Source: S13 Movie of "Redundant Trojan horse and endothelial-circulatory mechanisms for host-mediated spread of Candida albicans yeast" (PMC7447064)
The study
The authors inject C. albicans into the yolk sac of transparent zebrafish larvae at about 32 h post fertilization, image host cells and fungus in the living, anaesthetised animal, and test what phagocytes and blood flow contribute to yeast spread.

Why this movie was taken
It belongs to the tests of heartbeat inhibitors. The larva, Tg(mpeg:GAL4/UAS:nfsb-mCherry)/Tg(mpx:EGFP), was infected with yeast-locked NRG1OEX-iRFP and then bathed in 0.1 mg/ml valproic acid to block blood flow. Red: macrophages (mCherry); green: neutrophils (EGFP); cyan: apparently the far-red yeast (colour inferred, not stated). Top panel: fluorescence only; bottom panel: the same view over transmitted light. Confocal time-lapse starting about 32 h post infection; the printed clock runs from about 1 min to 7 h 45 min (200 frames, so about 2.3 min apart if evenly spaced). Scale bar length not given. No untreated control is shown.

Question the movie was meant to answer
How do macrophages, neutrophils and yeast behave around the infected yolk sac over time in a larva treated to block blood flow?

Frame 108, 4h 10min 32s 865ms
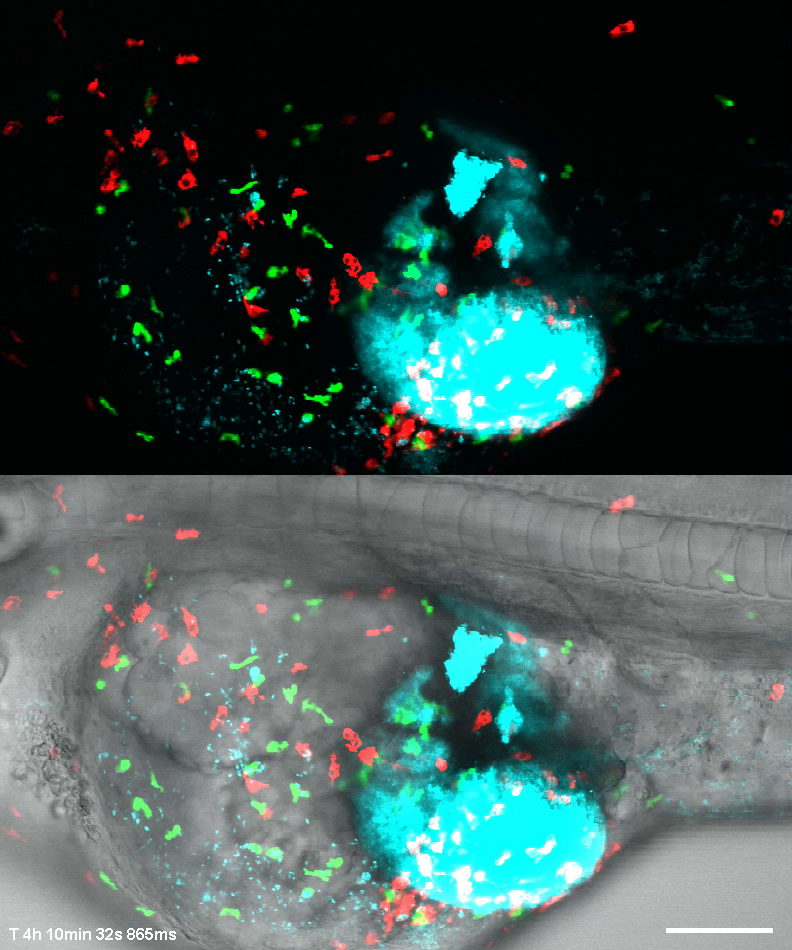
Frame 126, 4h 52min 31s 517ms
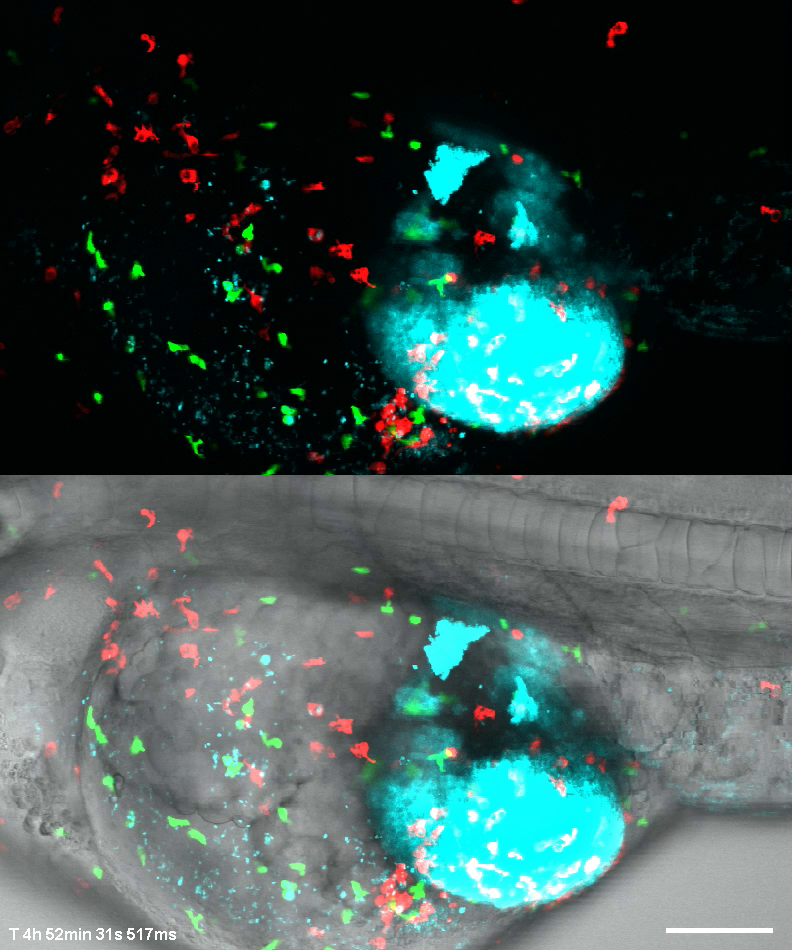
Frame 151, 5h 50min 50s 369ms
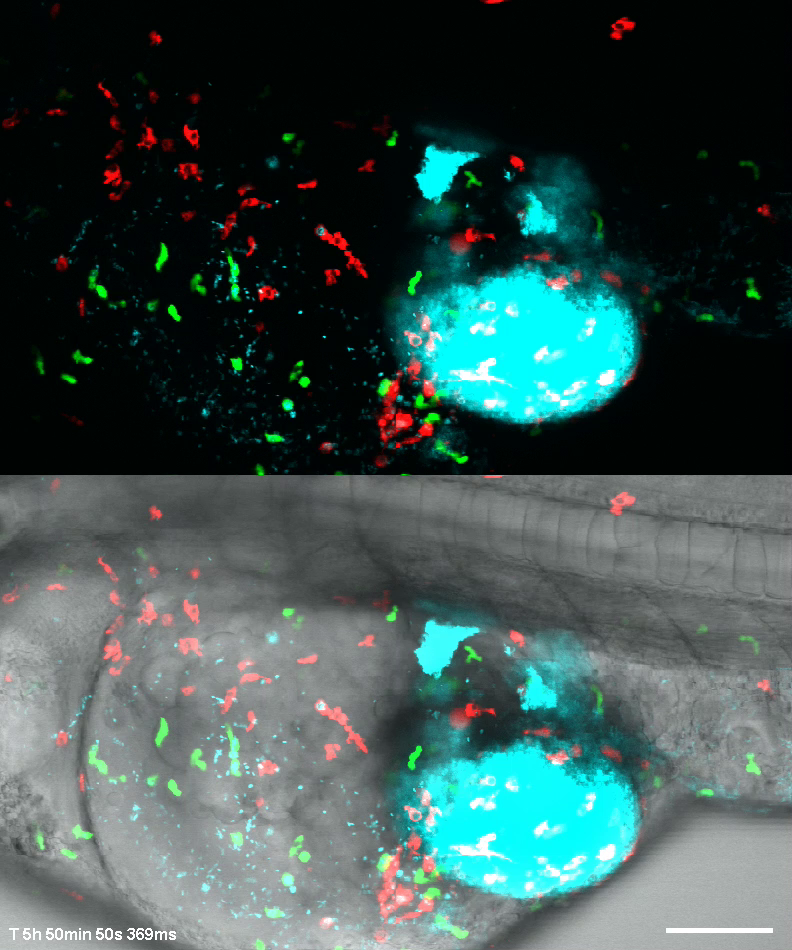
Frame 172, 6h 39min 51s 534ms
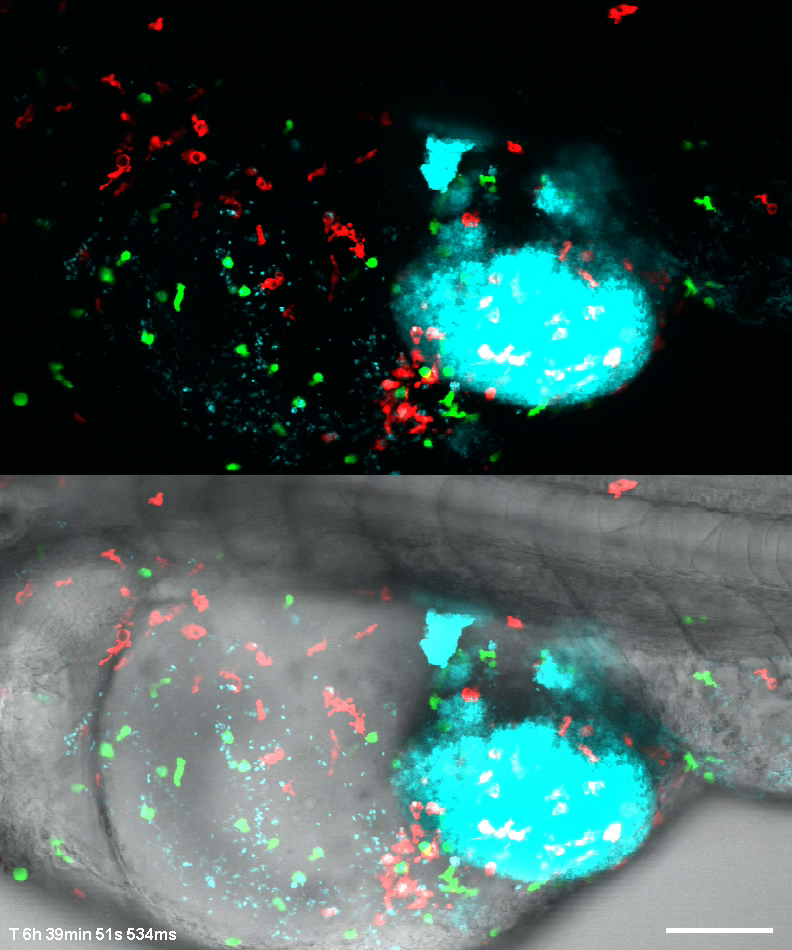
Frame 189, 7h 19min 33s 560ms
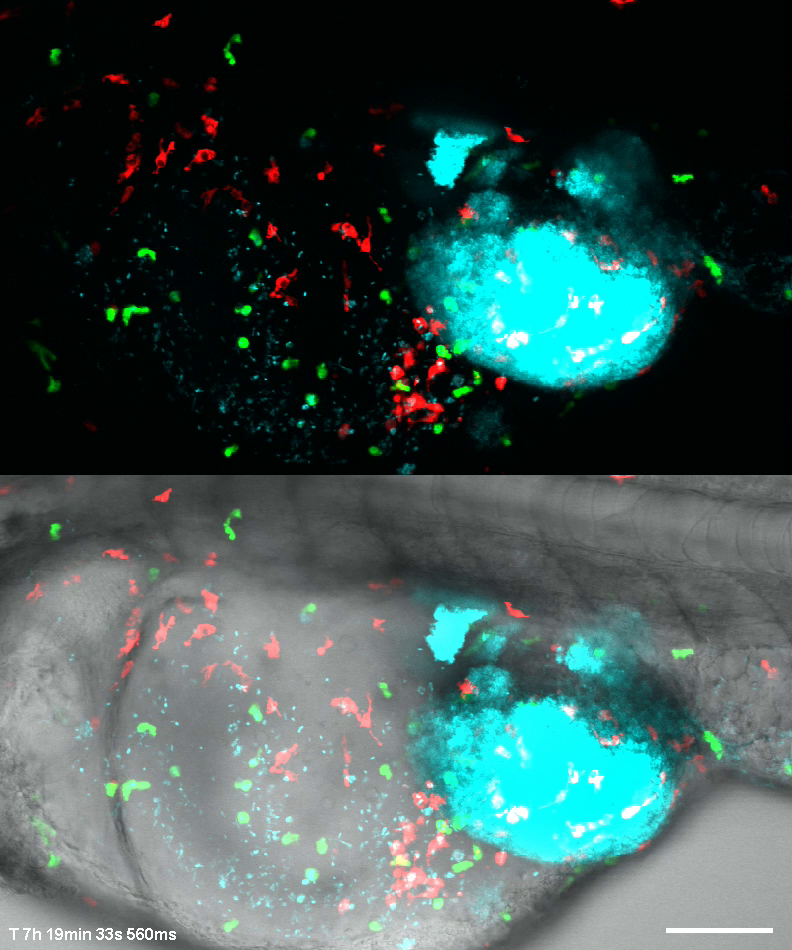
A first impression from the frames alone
A swollen macrophage remnant keeps its reporter for about an hour, then vanishes abruptly. Seen: after brief overlap with a neutrophil, the macrophage gains a dim smooth sphere around a sharp core. The sphere stays visible for about an hour, is touched by another macrophage, separates from it, then disappears within about 5 min. Established: lytic death with large membrane pores usually releases cytosolic protein quickly. Inference: prolonged retention suggests ballooning with a largely sealed membrane and late rupture, a two-step death rather than immediate lysis. The neutrophil contact may be coincidental.

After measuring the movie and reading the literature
One dying macrophage balloons and keeps its contents
In one drug-treated, Candida-infected fish larva, a single macrophage swelled into a smooth ball, kept its red protein for about an hour, and then faded over roughly ten minutes while drifting into the yeast mass.

This is one macrophage in one larva, and the tests that would settle its mechanism (z-stack, membrane dye, death reporter) cannot be run on the movie. What can be seen is a clear sequence, and the first reader's description is largely right.

For more than two hours the cell, just above the main yeast mass, is compact and bright. At about frame 125 a dim halo appears beside it and becomes a round bleb attached to the bright core. The core merges into the bleb over about 14 minutes, leaving a smooth, sharp-edged sphere. A neutrophil overlaps the cell at frame 126, probably one frame after the halo starts, so the contact is unlikely to be the trigger; this rests on one faint frame.

The sphere lasts to frame 156, about 72 minutes after onset. In the eight clean frames its radius grows from about 9.8 to 10.7 px while its brightness falls from about 148 to 121, so brightness times radius cubed stays within about 10%. Dilution inside a membrane that holds protein would do this. Two things count against a neat reading: the same estimate drops by about 16% between frames 132 and 133, and it varies twofold while a second macrophage overlaps. The swelling step itself cannot be tested, because the intact cell is clipped.

The ending needs correcting. The sphere does not simply vanish. It comes away from the second macrophage, moves about 58 px down the image, and its interior reads 125, 67, 32, 19, 5, 1 over frames 156-161, with an outline to about frame 160. Tissue barely shifts and red elsewhere is steady. This argues against a burst. Leakage from a ghost is slightly favoured (55%), because at frame 157 intensity halves with size and edge unchanged. But the fade coincides with entry into bright yeast haze, and the fitted radius falls at 158, so loss into depth is a strong rival (40%).

No second case was found in four other movies, but the detector is blind over dense yeast and two movies were too coarse. S10 Fig, the only figure of this experiment, plots recruitment and dissemination; the passages searched do not mention the event.

Staged death is established in cultured macrophages. What remains new is the hour-long interval in a living animal, in a single cell, with drug toxicity and death pathway both open.

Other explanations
1. Intact macrophage out of focus: about 3%. Edge sigma 1.5-2.2 px and a continuous bleb-to-sphere sequence speak against it.
2. Ballooned cell real, but the final loss is sinking below the stack or attenuation under yeast: about 40%. For: fades as it moves 14-22 px per frame into bright yeast haze; radius 8.8 at 158 could be a cap leaving the stack. Against: at 157, before entering the brightest haze, intensity has halved with edge (1.6 px) and radius (10.4 px) almost unchanged. Untested without z.
3. Sudden rupture: about 5%. The disc outline persists through 3-4 fading frames.
About the cause (separate question):
4. Neutrophil attack as trigger: about 10-15%. The halo probably starts one frame before overlap, but that rests on one faint frame. A neutrophil overlapped the cell at frame 111 with no swelling following.
5. Valproic acid toxicity: untested; no vehicle movie at matched settings.
6. Bleaching or display change: about 2%; red elsewhere is steady.

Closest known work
Nearest, opened: PMC5682879 (passages). Pyroptotic mouse macrophages die and lyse in separable steps, with rounded membrane extrusions; cytosolic GFP/tdTomato loss starts 4-5 min after dye entry and is slower with glycine. Same: staged swelling, then gradual fluorophore loss. Differs: cultured cells, no hour-long retention in the passages read.
PMC6294780 (passages): swelling of up to 30-50% in volume from about 13 min before rupture. Differs: in vitro, shorter, less swelling.
PMC7181687 (passages) and PMC12830592 (passages): zebrafish macrophage death in infection; no ballooning time course in the passages read.
Search abstracts only, not opened: PMC10611922 (soluble proteins leave, organelles stay in pyroptotic corpses), PMC12875121 (gasdermin mRNA, liver in vivo), PMC12779560 (ballooning when necroptotic rupture is blocked), PMC4888881, PMC4382923, PMC4072798 (Candida and macrophage pyroptosis).
Left as new: the long interval, in a living larva, in one cell.

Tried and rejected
Integrated mCherry across the swelling: intact cell clipped at 255. Threshold segmentation in frames 143-154: merges with the touching macrophage; replaced by masked disc fits, still unreliable there. Fixed-spot reading of near-zero red at 158: wrong, the sphere had moved. First drift test returned zeros and was not used; windowed cross-correlation replaced it. Physical size: scale-bar length (107 px) is not stated.

